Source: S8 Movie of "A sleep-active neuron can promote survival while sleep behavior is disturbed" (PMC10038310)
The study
The authors express mutant, constitutively active ion channels in the single neuron RIS to shift its activity down or up, and test how this affects sleep behavior and survival, mainly in starved first-stage larvae.

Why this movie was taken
It is a plain view of the general movement and posture of one engineered strain, RIS::unc-58gf, on a growth plate; a companion movie shows wild type. The strain carries a sodium-leak channel, UNC-58(L428F), expressed from the flp-11 promoter. The caption does not say whether this is the strong or weak expression line; the text cites the movie for the strong one. These are not the starved larvae in microchambers used for most of the study. The view is a single grayscale panel from a stereomicroscope, with no fluorescence shown. Images were acquired at 2 Hz (0.5 s apart) and are played at 4 frames per second; there are 115 frames, so about 1 min if none were dropped. Scale bar 1 mm.

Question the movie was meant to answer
How do worms of this strain move on a plate, and what body posture do they hold?

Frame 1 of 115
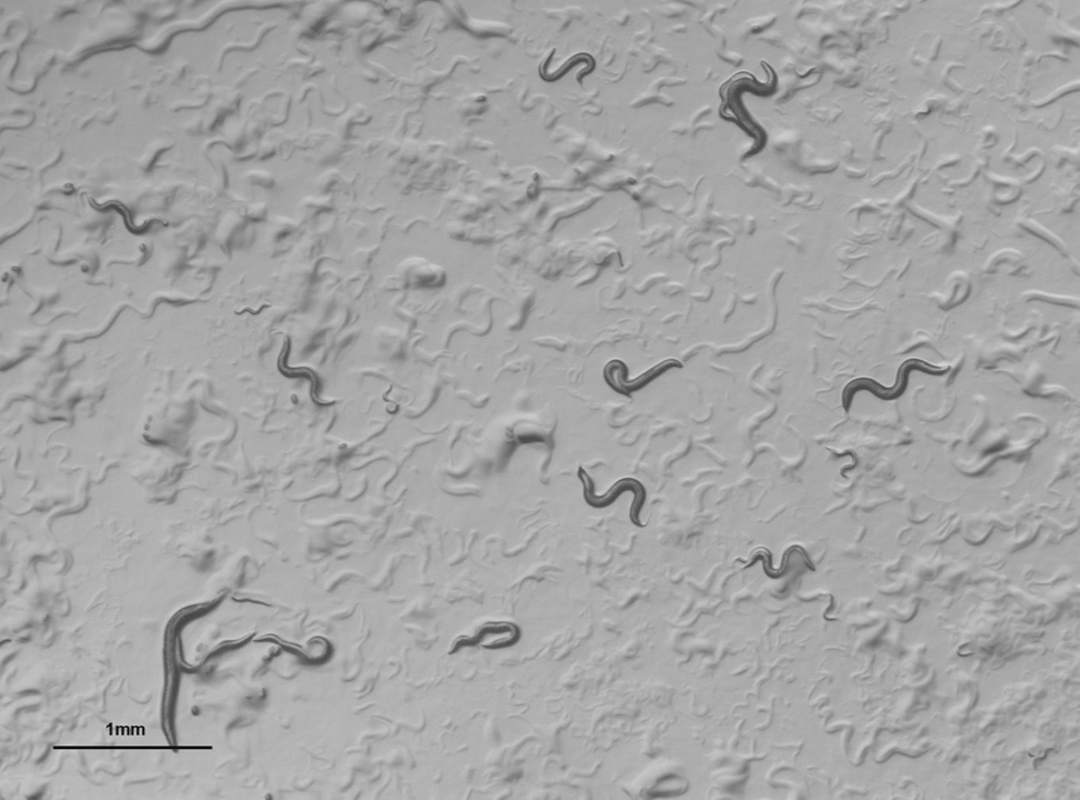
This is a mixed-age *C. elegans* population on a plate, each worm carrying one altered neuron, RIS. A worm crawls by alternately contracting its dorsal and ventral body-wall muscles, with excitatory motor neurons driving one side while GABA relaxes the other, so bends travel along the body. RIS, a single interneuron in the head, is known from other work to depolarize at sleep onset and release FLP-11 neuropeptides and GABA, quieting movement and feeding. Sleeping larvae become still with fewer, shallower bends, which muscle still holds actively (PMC4099128), and switching RIS on in awake worms freezes posture without loss of muscle tone (PMC6736843). Here the flp-11 promoter drives a leaky sodium channel mainly in RIS, which should depolarize it. The movie asks whether that constant push leaves worms immobile or still able to crawl.

At this moment, most worms hold bent bodies. Several mid-sized animals form S-shaped waves, so their muscles are probably holding differential tone, while a few are hooked or coiled at one end or folded back on themselves. The largest worm, over 1 mm long and probably an adult, is straighter along much of its body, and tiny larvae lie scattered around. Grooves across the plate surface record earlier crawling, though not which worms made it or when. One frame cannot separate active undulation from a held posture, so sleep or wakefulness remains open.

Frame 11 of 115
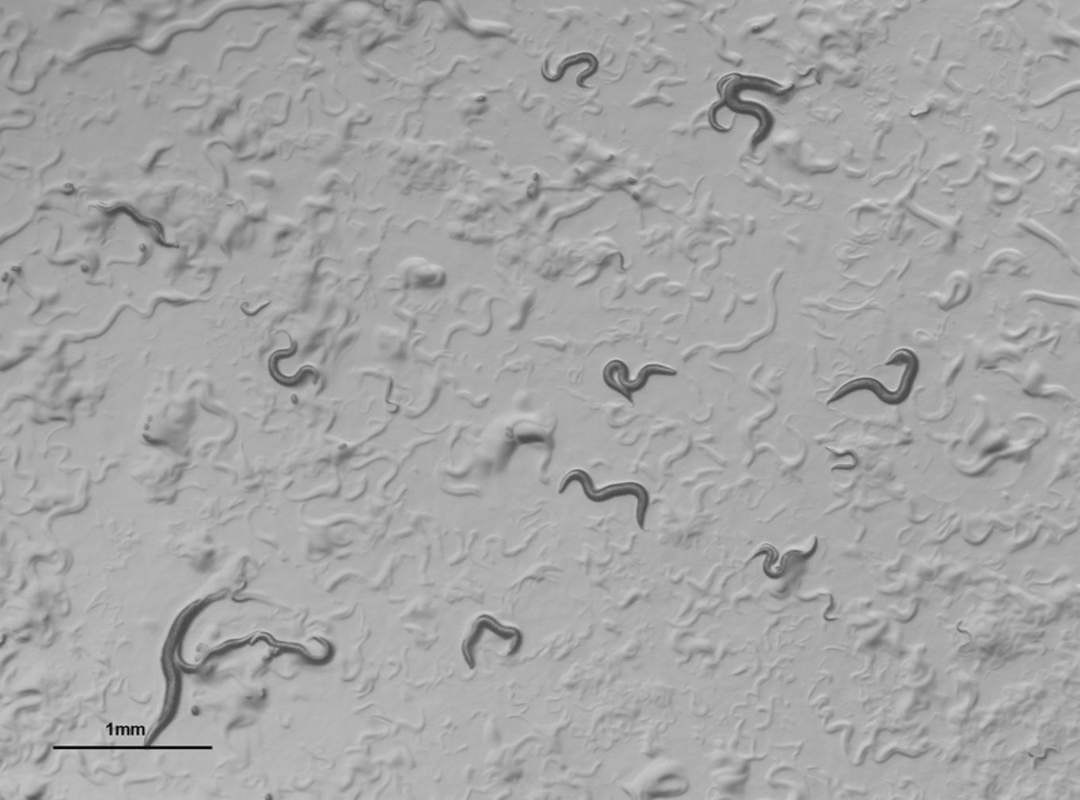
Most of these worms are actively contracting body-wall muscle, so RIS carrying the leak channel is not holding the population in the stillness of sleep. Over about 5 s, the worm that was folded on itself opens into an arch, a nearby S-shaped worm reshapes one end, and the large worm sweeps its free end from side to side as its nearly straight body takes on a gentle curve. Small larvae change shape too.

These bends yield little travel: most animals stay close to where they began. One mid-sized worm turns a shallow wave into a deep hook as one end swings back over the body, while another keeps its tight coil and moves mainly its free end. Dorsal and ventral muscles are clearly working, but their bends are probably not joining into sustained waves of propulsion. Altered RIS output could disturb that coordination, though brief turns or reversals could look alike over 5 s, and neither RIS activity nor a control is visible here.

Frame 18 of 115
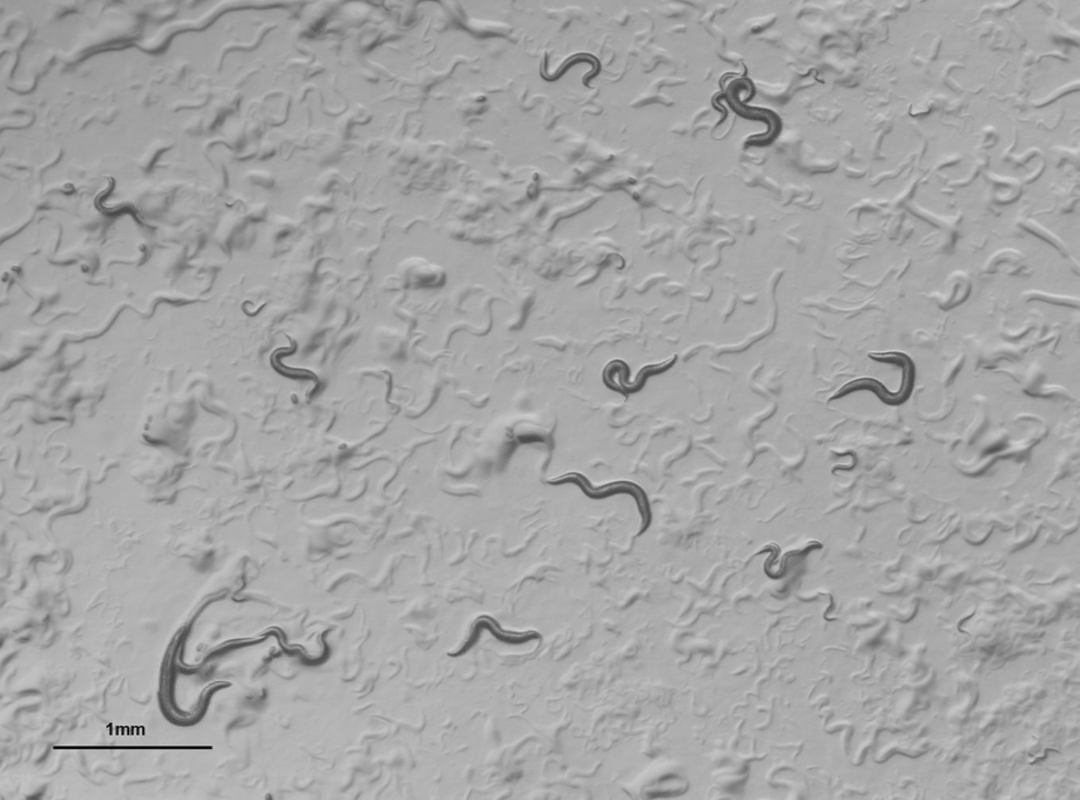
The largest worm begins to crawl forward, so its motor circuit can turn a bend at the leading end into thrust. Over the first 2.5 s its free end curls sideways and then back alongside its own body, making a J; in the last second the tip re-bends outward. One side's muscle is probably contracting while the other relaxes, and the bend is then taken up behind it: the tail slips about 0.2 mm along its groove, nearly all in the last 2 s, at roughly 0.1 mm/s. A small worm at the edge of the group also runs briefly, hooking its front end to one side and drawing its tail in by about 0.2 mm in 1.5 s.

Other animals reverse bends locally: the loop on the large worm's neighbour opens and re-curves the other way, the arched mid-sized worm flattens, and a clustered worm coils tightly. They shift by only a fraction of a body length, where adult wild-type worms crawling at 0.1-0.2 mm/s would cover several tenths of a millimetre. Dwelling on food would also keep displacement low, so the leak channel's role remains unproven here.

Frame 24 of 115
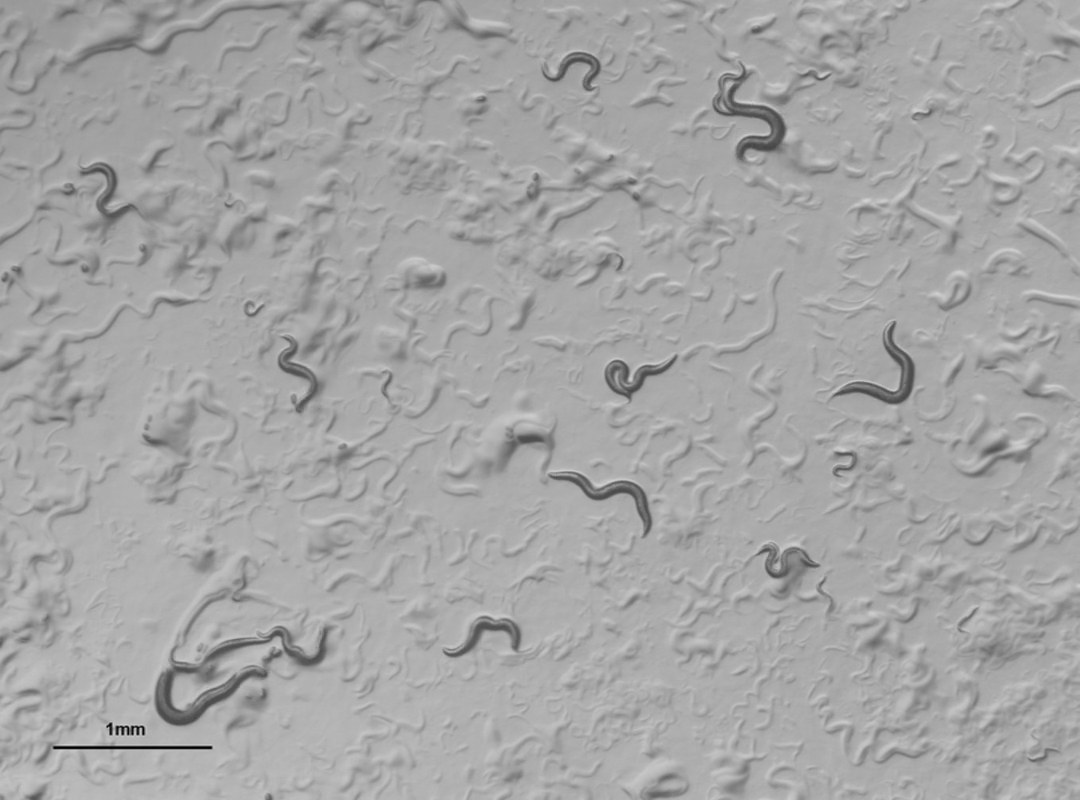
The largest worm keeps crawling forward, so its motor circuit can pass bends down the body and turn them into sustained thrust. Over 3 s its leading end opens out of the hook and reaches toward its neighbour. The midbody flows around the same bend, and the tail pulls out of its groove and leaves it empty. It covers roughly 0.3 mm at about 0.1 mm/s, the slow end of adult crawling. The small worm at the edge finishes its own short run within about 1.5 s and then holds an S.

Activity differs between worms. The clustered worm uncoils into an S, the hooked worm swings one end outward while its midbody stays put, and another arches more deeply by bending one end down. The tightly coiled worm and the wavy worm below it barely change. Their held bends do not tell sleep from waking: in other work RIS activation freezes posture while muscle tone persists (PMC6736843), and 3 s could simply be a pause. Leaky RIS drive may favour such pauses, though only wild-type comparison could show that.

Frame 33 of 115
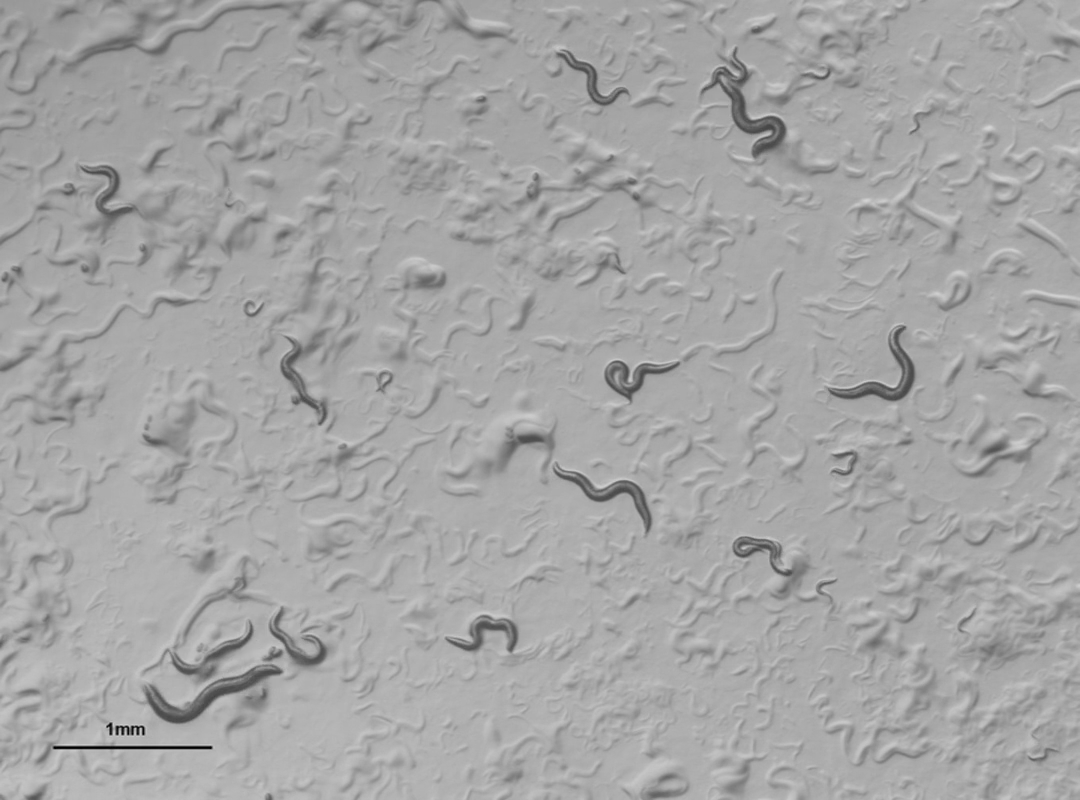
The largest worm's crawl is brief: its front end advances about 0.1 mm in the first 2-2.5 s, then holds its place while the rear swings out of the bend and the body settles into a shallow wave. The slender animal touching it is now clearly a separate, smaller worm, which curls its far end upward.

Others act in similar short bouts. An S-shaped worm at the far side of the group slides about 0.2 mm in roughly 2.5 s, its finely tapered end pushing out while the opposite end draws in. If the tapered end is the tail, it is backing up. The arched worm turns into an S by about 2.5 s, then nearly stops; the small clumped worm unfolds, shifts roughly 0.15 mm and bends one end into a hairpin; another sweeps and extends one end while its other end stays anchored. These motor circuits can start bends but rarely sustain a run.

The wavy worm has barely changed for about 7.5 s, and the coiled worm has kept its coil since the movie began, about 16 s. Leaky RIS drive could shorten movement bouts by releasing inhibitory transmitters, but feeding on the spot would look similar.

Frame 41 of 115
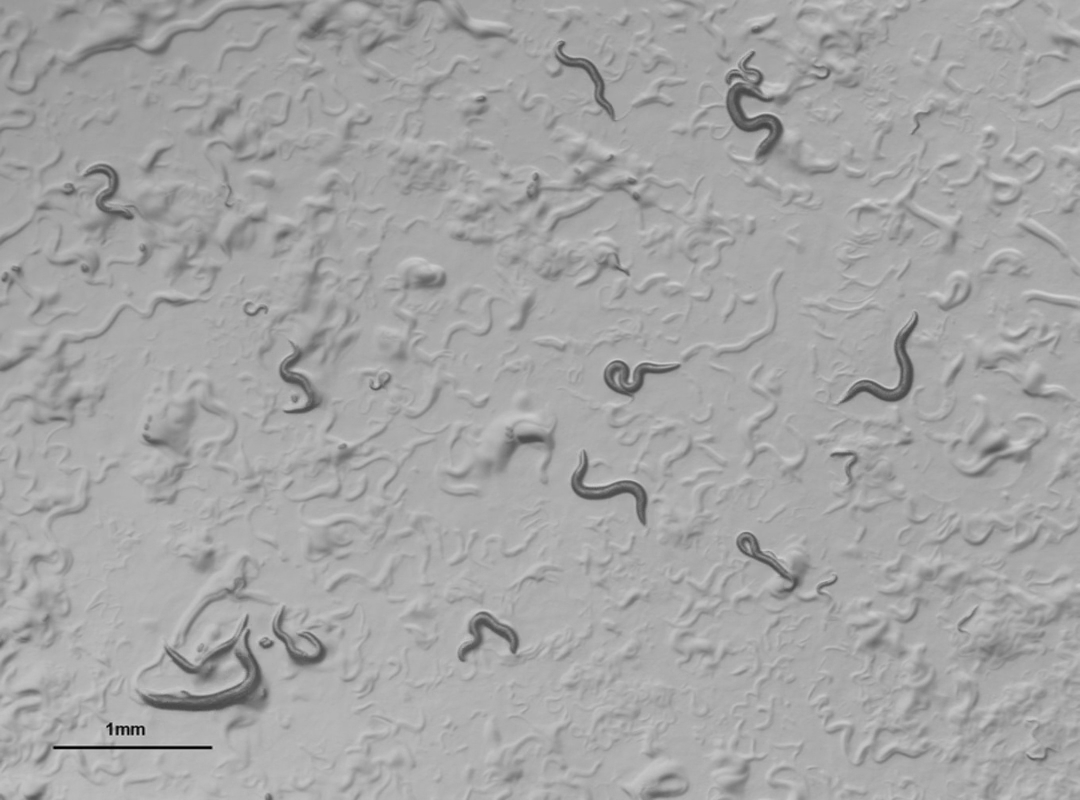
The wavy worm has left its pause, so its held bends were a reversible stop rather than lasting paralysis. After about 1 s its far end begins to lift, and over the next 3 s its shallow wave deepens into a Z while its other end stays nearly in place. The tightly coiled worm beside it keeps the coil it has had for the full 20 s so far, moving little but its free end.

The largest worm bends steadily instead of crawling on: one end sweeps up toward the slender neighbour, turning the shallow wave into a broad U with little net travel. Muscle on the inner side is probably contracting progressively while the opposite side relaxes. Several smaller worms also move mainly one end, and the hairpinned one closes its end into a loop as its remaining body straightens.

Posture is therefore actively controlled even where travel is poor. Leaky RIS drive may favour stops without abolishing arousal, but ordinary dwelling could produce this mixture too.

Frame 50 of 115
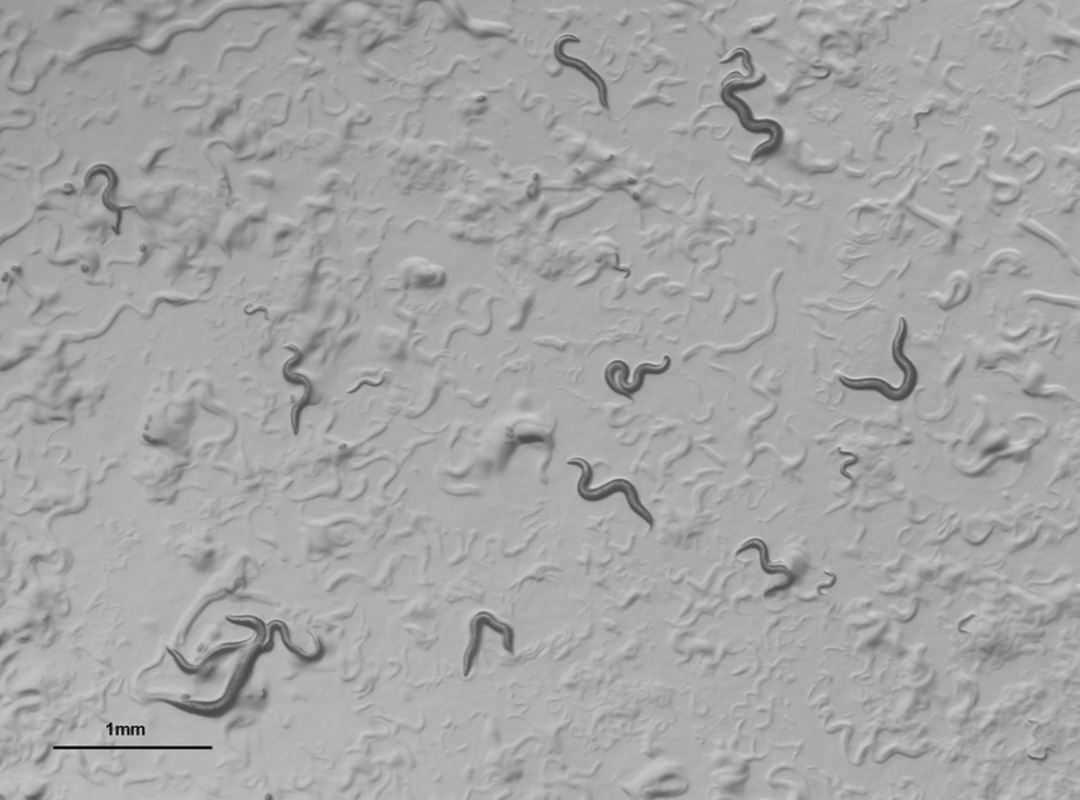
The largest worm creeps forward again while its leading end explores, so its motor circuit resumes propulsion after the previous stop. Its tail withdraws only about 0.15 mm, mostly in the first 2.5 s and again in the last second, leaving an empty groove. The hooked neighbour swings one end across the gap, and the two touch within 1-2 s. An end, probably the large worm's, then lifts and curls away over the slender animal. Touch-sensitive neurons could prompt that withdrawal, but an ordinary head swing would look alike, and the overlapping bodies make ownership uncertain.

Elsewhere, muscle mainly reshapes one end: the hairpinned worm opens into waves within about 2 s, two others unfurl and extend an end, and a tiny larva uncurls. The tight coil has persisted for the 24.5 s since the start, though its free end now bends up, so that animal is not wholly quiescent. If RIS drive is raised, it has not silenced local bending; whether it limits travel still needs the wild-type comparison.

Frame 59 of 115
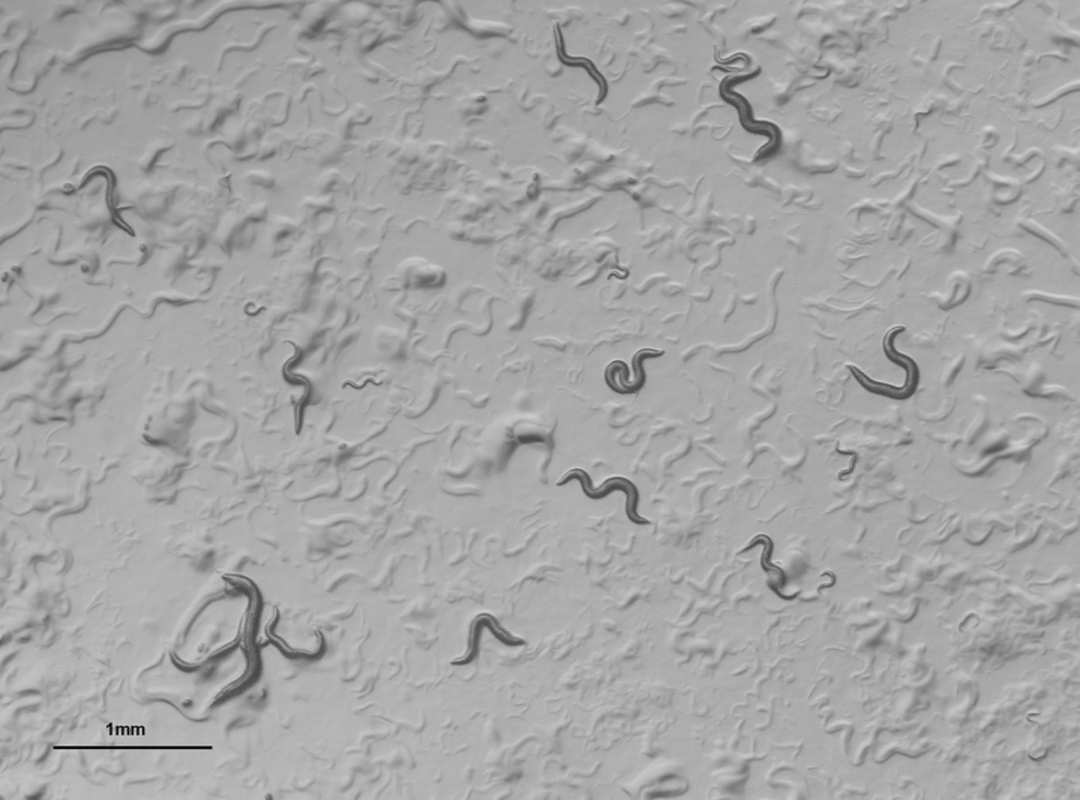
The largest worm's motor circuit now sustains forward propulsion. Its body straightens as it slides ahead and its tail withdraws about 0.35 mm at a nearly steady 0.08 mm/s through the whole 4.5 s, so bends at the front are being carried back along the body. The leading end is now continuous with its thick body, which settles the earlier question of whose end it was. It swings to one side and then curls back the other way, so opposing head muscles alternate while the body still advances.

Other animals bend without travelling. One worm hooks and straightens one end repeatedly with little net movement, and the lower hairpin opens into a wide arch around a nearly fixed apex. The coiled worm folds its free end inward and then extends it again; its coil, at the end with the whip-like tail, has lasted 29 s. Two mid-sized worms hold S-shapes almost unchanged.

Sustained depolarization of RIS could oppose the command for locomotion in those animals while leaving local bending, but it clearly does not block a run in this one. Dwelling on food would also fit.

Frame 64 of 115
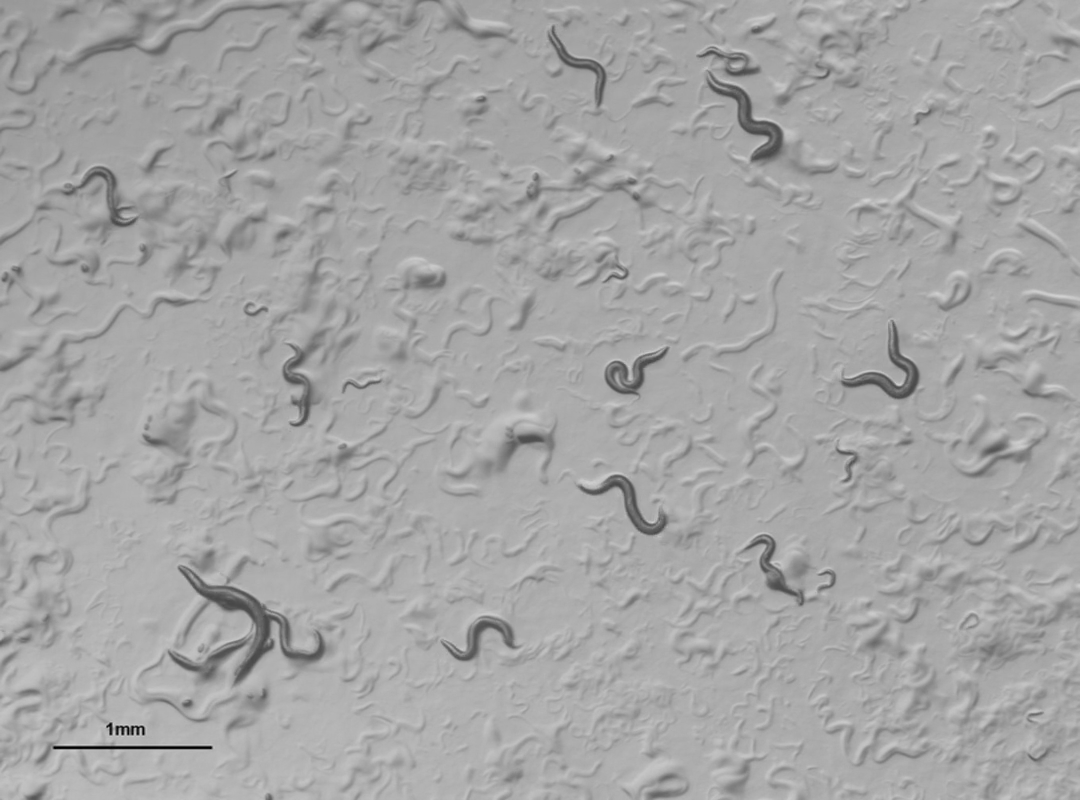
The largest worm continues its forward run, so its motor circuit keeps linking the head bend to body bends and producing thrust. Its curled head opens outward over the first second and then reaches forward, the midbody takes up the turn behind it, and the tail withdraws about 0.2 mm in 2.5 s, nearly all in the first 2 s. That is roughly 0.1 mm/s, as before, while it brushes past the slender neighbour.

The wavy mid-sized worm also moves off abruptly after about 1.5 s, but probably backward. Its finely tapered end, likely the tail, pushes out into a curl while the opposite, more exploratory end slips back out of its groove by about 0.15 mm. Backward command interneurons would drive such a move. The arched worm turns a simple arch into an S by curling one end up.

Others only swing their ends: one hooks, another straightens, and the coil has lasted about 31 s. Two animals travelling, in different directions along their bodies, show that this strain retains both propulsion programs; leaky RIS drive may shorten bouts rather than block them, but dwelling is still possible.

